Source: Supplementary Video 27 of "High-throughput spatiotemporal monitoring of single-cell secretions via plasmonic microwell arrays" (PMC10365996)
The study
The authors place single living cells in open-top PDMS microwells on a gold film pierced with nanoholes. Receptors on the gold bind a chosen secreted molecule, and binding changes the light transmitted through the film. The same light also gives ordinary images of the cell.

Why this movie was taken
It tests the system on a cytokine, interleukin-2 (IL-2), using one mouse EL-4 cell in medium with a stimulation cocktail (PMA and ionomycin), on a surface coated with anti-IL-2 antibody. This is the label-free greyscale optical image (near-infrared LED, about 850 nm, ×20 objective); the secretion map is a separate movie. Single panel: one round microwell with one cell. In the paper's optical images, a yellow line marks the cell boundary found by a machine-learning classifier; it is not a stain. The printed clock runs from 0 to 420 min over 43 frames, so about 10 min apart. No scale bar; the standard wells are 200 µm wide, but the size of this one is not stated.

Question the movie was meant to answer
What do the cell's position, outline and appearance do over the recording?

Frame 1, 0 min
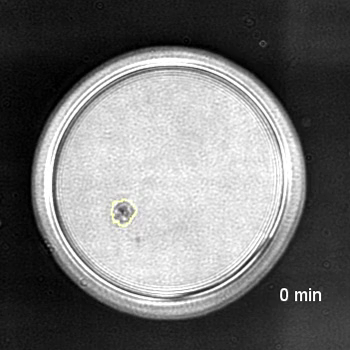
The system is a single EL-4 cell, a mouse T-lymphoma cell confined alone in a microwell, being pushed to make IL-2. In a normal T cell, engagement of the antigen receptor generates diacylglycerol and a calcium rise. Here PMA stands in for the first by activating protein kinase C, and ionomycin supplies the second by letting calcium in. Other work shows that these arms converge on the IL-2 promoter through AP-1, NF-κB and calcium/calcineurin-driven NFAT; in EL-4 cells given these two drugs, blocking NF-κB activation strongly reduces IL-2 expression (PMC8658103). T cells hold little ready-made IL-2, so secretion must wait for transcription, translation and passage through the ER and Golgi, usually an hour or more. Released IL-2 would diffuse to the anti-IL-2 antibody on the gold floor, but that binding is read in the separate map. This movie can report only where the cell sits, its shape and its optical texture.

At the start the cell is compact and roughly round, as expected of a lymphoid cell that grows mostly in suspension. It rests about halfway between the well's centre and its wall, with a diameter about a tenth of the floor's, and shows no obvious spreading or long protrusion. Its granular interior, darkest near the centre and broken by a few bright patches toward the edge, reflects refraction and scattering by the nucleus and organelles. The small scallops follow the classifier's boundary and need not be membrane ruffles. One frame cannot show whether the cell is attached, motile or already responding.

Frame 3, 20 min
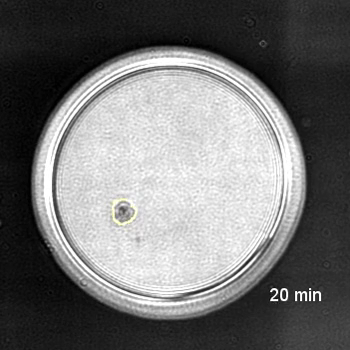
The cell stays where it settled and keeps its compact, rounded form, so 20 minutes of stimulation has brought no visible migration, polarisation or spreading. An unattached cell of this size should wander by a noticeable fraction of its diameter in that time through Brownian motion alone, so it is probably held weakly to the floor. Rounded cells can stick without flattening.

Its interior does change: the bright patches near one edge fade by 10 min, and by 20 min the body is a more even grey with a bright crescent along the opposite edge. Shifting organelles, remodelling of the cortical actin or a slight roll of the cell could each redistribute refraction this way, as could a small focus change. The smoother boundary is within the classifier's variation.

PKC and calcium signalling normally begin within minutes, but they are invisible here, and 20 min is early for newly made IL-2.

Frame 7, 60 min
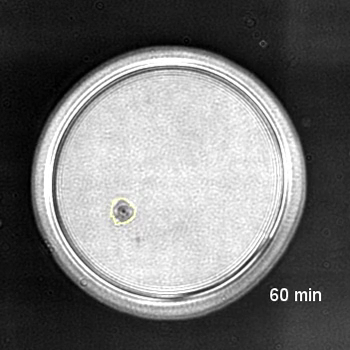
The EL-4 cell remains in place and rounded through the first hour, with no net migration, sustained spreading or lasting protrusion. Its body wanders by less than a twentieth of its width, which strengthens the case for weak attachment. In other work, PKC activation by PMA increases integrin adhesiveness, and PMA-sensitive EL-4 lines become adherent. This cell was already stationary early on, however, so its hold cannot be credited to the drug. The small bulges in the classifier's boundary come and go without matching movement of the body.

Inside, a dark centre is present throughout: broad at 30 min, streakier at 40 min and condensed around a small, very dark spot at 60 min. The paler zone around it changes more, with the bright crescent spreading into an angular bright rim by 40 min and fading again by 60 min. The centre is therefore a standing feature, probably the nucleus, clustered organelles or the thickest part of a rounded cell acting as a lens, while the surrounding cytoplasm fluctuates. Organelle movement, cortical changes or slight rolling could all contribute, and nothing marks a step in activation.

By now IL-2 transcription is probably under way, but nothing here reports it, or secretion.

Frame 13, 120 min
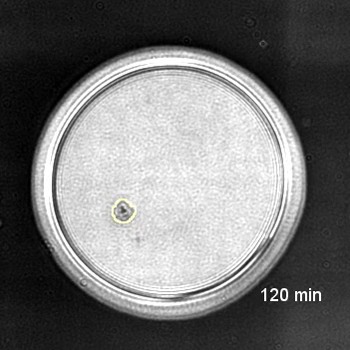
The EL-4 cell stays in place, compact and undivided through its second hour, with no sustained spreading or polarised shape. That fits the stimulus: PMA and ionomycin act throughout the cell, bypassing the antigen receptor, so they provide no local contact cue. In other work, T cells engaging a target flatten against it and turn their centrosome and Golgi toward the contact. There is also no obvious shrinkage or persistent blebbing to suggest calcium-overload death; the apoptotic cell filmed on the same platform, by contrast, breaks into a cluster of bright-centred blebs within about two hours.

The dark centre persists through the whole hour and only changes form: it is strongest and most condensed around 90–100 min, then irregular and slightly weaker at 120 min. Gathered organelles, a changed nuclear outline or altered cell height could produce such changes. The well rim stays equally sharp, making a large focus shift unlikely.

New IL-2 is probably moving through the ER and Golgi. In the paper's separate map of this cell, faint spots around it give way by 110–120 min to a weak but coherent crescent of signal on the side facing the nearest wall. Secretion has therefore probably begun, with capture one-sided although the cell's outline is not.

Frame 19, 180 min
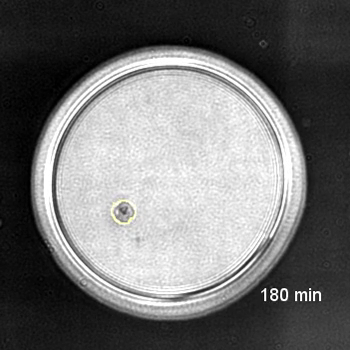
The EL-4 cell remains a compact, stationary source through its third hour, when newly made IL-2 is probably leaving it. In other work, T cells release IL-2 continuously in small vesicles as it is made, rather than from a large stored pool. Fusion of such vesicles adds little membrane, and endocytosis recovers much of it, so the unchanged overall size is compatible with active secretion but does not demonstrate it. Because the cell holds its place, any IL-2 it releases would reach the antibody-coated floor from a nearly fixed point.

The cell's interior keeps rearranging: the dark centre varies in shape, is compact and strong at 170 min, and by 180 min is a smaller, angular patch in a paler, more even body. This weakens any idea that the 120 min texture marked a lasting state. Organelle movement or changing cell height are both plausible. The outline ends rounder, but brief side bulges around 140–160 min did not become a protrusion.

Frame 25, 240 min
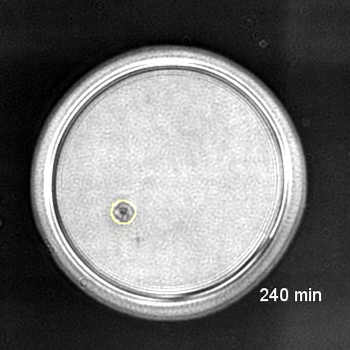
The EL-4 cell passes four hours still anchored, compact and undivided, with no visible sign of decline under continuous stimulation. Its body keeps the same place and overall size, and a pointed bulge in the outline at 210 min is gone by 220 min, so it was not the start of spreading or migration. The angular dark patch of 180 min varies from frame to frame and ends as a small dark centre within a greyer body, much like the 60 min pattern. Such recurrence favours reversible organelle movement or height changes over progressive remodelling.

In other work, PMA outlasts natural diacylglycerol because cells break it down slowly, while a sustained calcium rise keeps NFAT in the nucleus. Both would prolong IL-2 transcription, so the cell is probably still making and releasing the cytokine. Prolonged PMA can also deplete PKC, which might later weaken that drive, but neither process is visible here.

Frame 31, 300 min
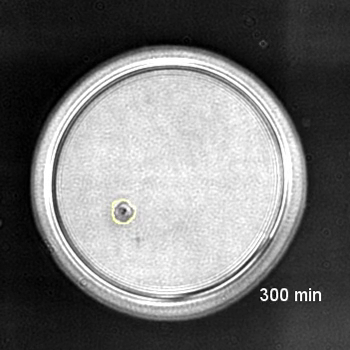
The EL-4 cell spends its fifth hour as before, held in place, compact and undivided, with no lasting spreading or protrusion. Five hours without division says little, because lymphoma lines usually need half a day or more per cycle, and in other work PMA can also slow the growth of sensitive EL-4 lines.

The interior continues to fluctuate: the dark centre gains contrast beside a bright patch at 270 min, softens by 290 min, and ends as a small dark spot with a bright patch at one side. Such changes in a stationary body probably reflect a living, ATP-driven cytoskeleton moving organelles, though rocking on a weak attachment could contribute. The slightly angular outline is within the classifier's variation.

Secretion need not have run steadily. In the paper's separate map, the IL-2 signal beside this cell peaks near 250 min and then shows no net rise by 300 min, although nothing in the cell's appearance marks the change. A pause in release, loss of bound IL-2 from the antibody or noise in the map could each explain it. Recapture by the cell is less likely: in primary human T cells, PMA and ionomycin raise the receptor chain CD25 but not its partner CD132, so the high-affinity receptor assembles poorly (PMC13273920). EL-4 may differ.

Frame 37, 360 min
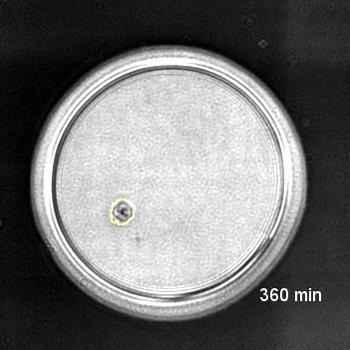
The EL-4 cell completes six hours as the same compact, anchored, undivided source, with no spreading or directed migration. Its small shift by 360 min is within the earlier jitter, and a notch in the outline at 350 min does not persist, so neither marks a change in behaviour.

The interior dark spot softens into a more even grey around 320–330 min, returns by 340 min and is irregular at 360 min, adding another reversible cycle. In other cells, motors carry organelles at up to about a micrometre per second, enough to cross a cell this size in well under a minute. Images ten minutes apart would therefore catch separate arrangements, not the movements between them; slight rocking remains possible.

IL-2 output is probably continuing. In other work, T-cell activation also stabilises the normally short-lived IL-2 mRNA, which would let each transcript yield more cytokine, but this movie cannot show whether output is rising or falling.

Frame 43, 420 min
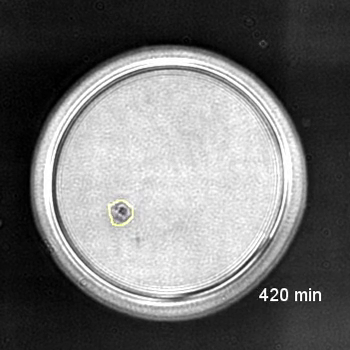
The EL-4 cell ends seven hours of stimulation as one compact, undivided cell, but not quite where it began. From 400 min its body sits roughly a tenth of its width nearer the closest wall and stays there to 420 min. Its near edge advances while its far edge withdraws, with a speck on the floor unmoved, so the cell has shifted rather than spread. A slipping attachment, a roll or the start of crawling could do this; three frames cannot tell them apart. In the paper's separate map, the IL-2 signal around the cell roughly doubles at the same time, having always been strongest on broadly this side. A shared cause is possible, and so is an optical effect of the shifted cell on the map.

The cell's size holds steady. In other work, resting T cells enlarge into blasts over roughly a day after activation, but EL-4 is already a proliferating lymphoma line, so little growth would be expected even if the IL-2 programme is fully on. The notch in the outline at 370 min closes by 380 min, and the outline ends angular.

The dark centre reaches its strongest at 380 min, weakens abruptly by 390 min and stays at middling strength afterwards, within a body whose pale patches have rearranged. Together with the intact outline and lack of lasting blebbing, this suggests a living cell, though rocking could add to the changes.

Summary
The movie follows one EL-4 lymphoma cell, isolated in a microwell and driven to make IL-2. PMA activates protein kinase C and ionomycin raises calcium. Other work shows that these signals converge on the IL-2 promoter through AP-1, NF-κB and NFAT. New IL-2 then passes through the ER and Golgi, so secretion should begin after the first hour or so. Nothing in this movie shows it, but the paper's separate map of the same cell does: faint spots become a coherent crescent beside the cell by about 110–120 min. That signal grows to about 250 min, shows no net rise to 300 min, climbs again and roughly doubles at 400 min.

The cell stays rounded, similar in size and undivided from 0 to 420 min. It neither spreads nor holds a protrusion, which suits a lymphoid cell receiving a diffuse chemical stimulus without a local contact cue. It keeps its place until about 390 min, so weak attachment is likely, then shifts slightly. Its dark centre is present from the first frame to the last and changes in shape and strength, while the pale patches around it rearrange. Organelle movement, height changes or slight rocking could cause this. The cell is probably alive throughout and acts as a nearly fixed source of IL-2.

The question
The movie answers most of the question clearly. The cell's position varies by only about a twentieth of its width around its mean until 390 min. From 400 min the cell body sits roughly a tenth of its width nearer the closest wall, in all three remaining frames, while a speck on the floor has not moved. This is a small real displacement. The outline is scalloped at 0 min, rounder at 180 and 300 min and angular at 420 min, without lasting growth or shrinkage. The appearance question is answered only partly: the dark centre is weakest at 140 min and strongest at 380 min, but never disappears, and the cause of its changes is unresolved. IL-2 secretion is addressed only by the separate map.

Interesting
First, the cell holds its place without flattening. Integrins, adsorbed proteins or Fc-receptor contact with the antibody could tether it. Tethering is likely; its mechanism is unknown. Comparing stimulated and unstimulated cells on antibody, isotype-control and passivated surfaces, with integrin or Fc-receptor blocking, would separate these.

Second, a compact cell gives a one-sided IL-2 signal. In the separate map, most of it lies on the side facing the nearest wall from about 110 min onward. Release could be polarised by the Golgi despite the diffuse stimulus, or the nearby wall, liquid movement or uneven antibody could bias capture. I am confident of the asymmetry in the map, not of its cause. Imaging the Golgi and centrosome alongside the map, in many cells at different places in the well, would tell which.

Third, the shift at 400 min is broadly toward the side with most IL-2 and coincides with the map's jump. It could mean weakening adhesion, a roll or the start of motility, and the moved cell may itself alter the map. I am fairly confident that the cell moved; confidence in any link is low, because it rests on one late step in one cell. Longer, faster recordings of many cells, with interference reflection microscopy of the contact, would show whether adhesion changes before movement and whether release changes with it.

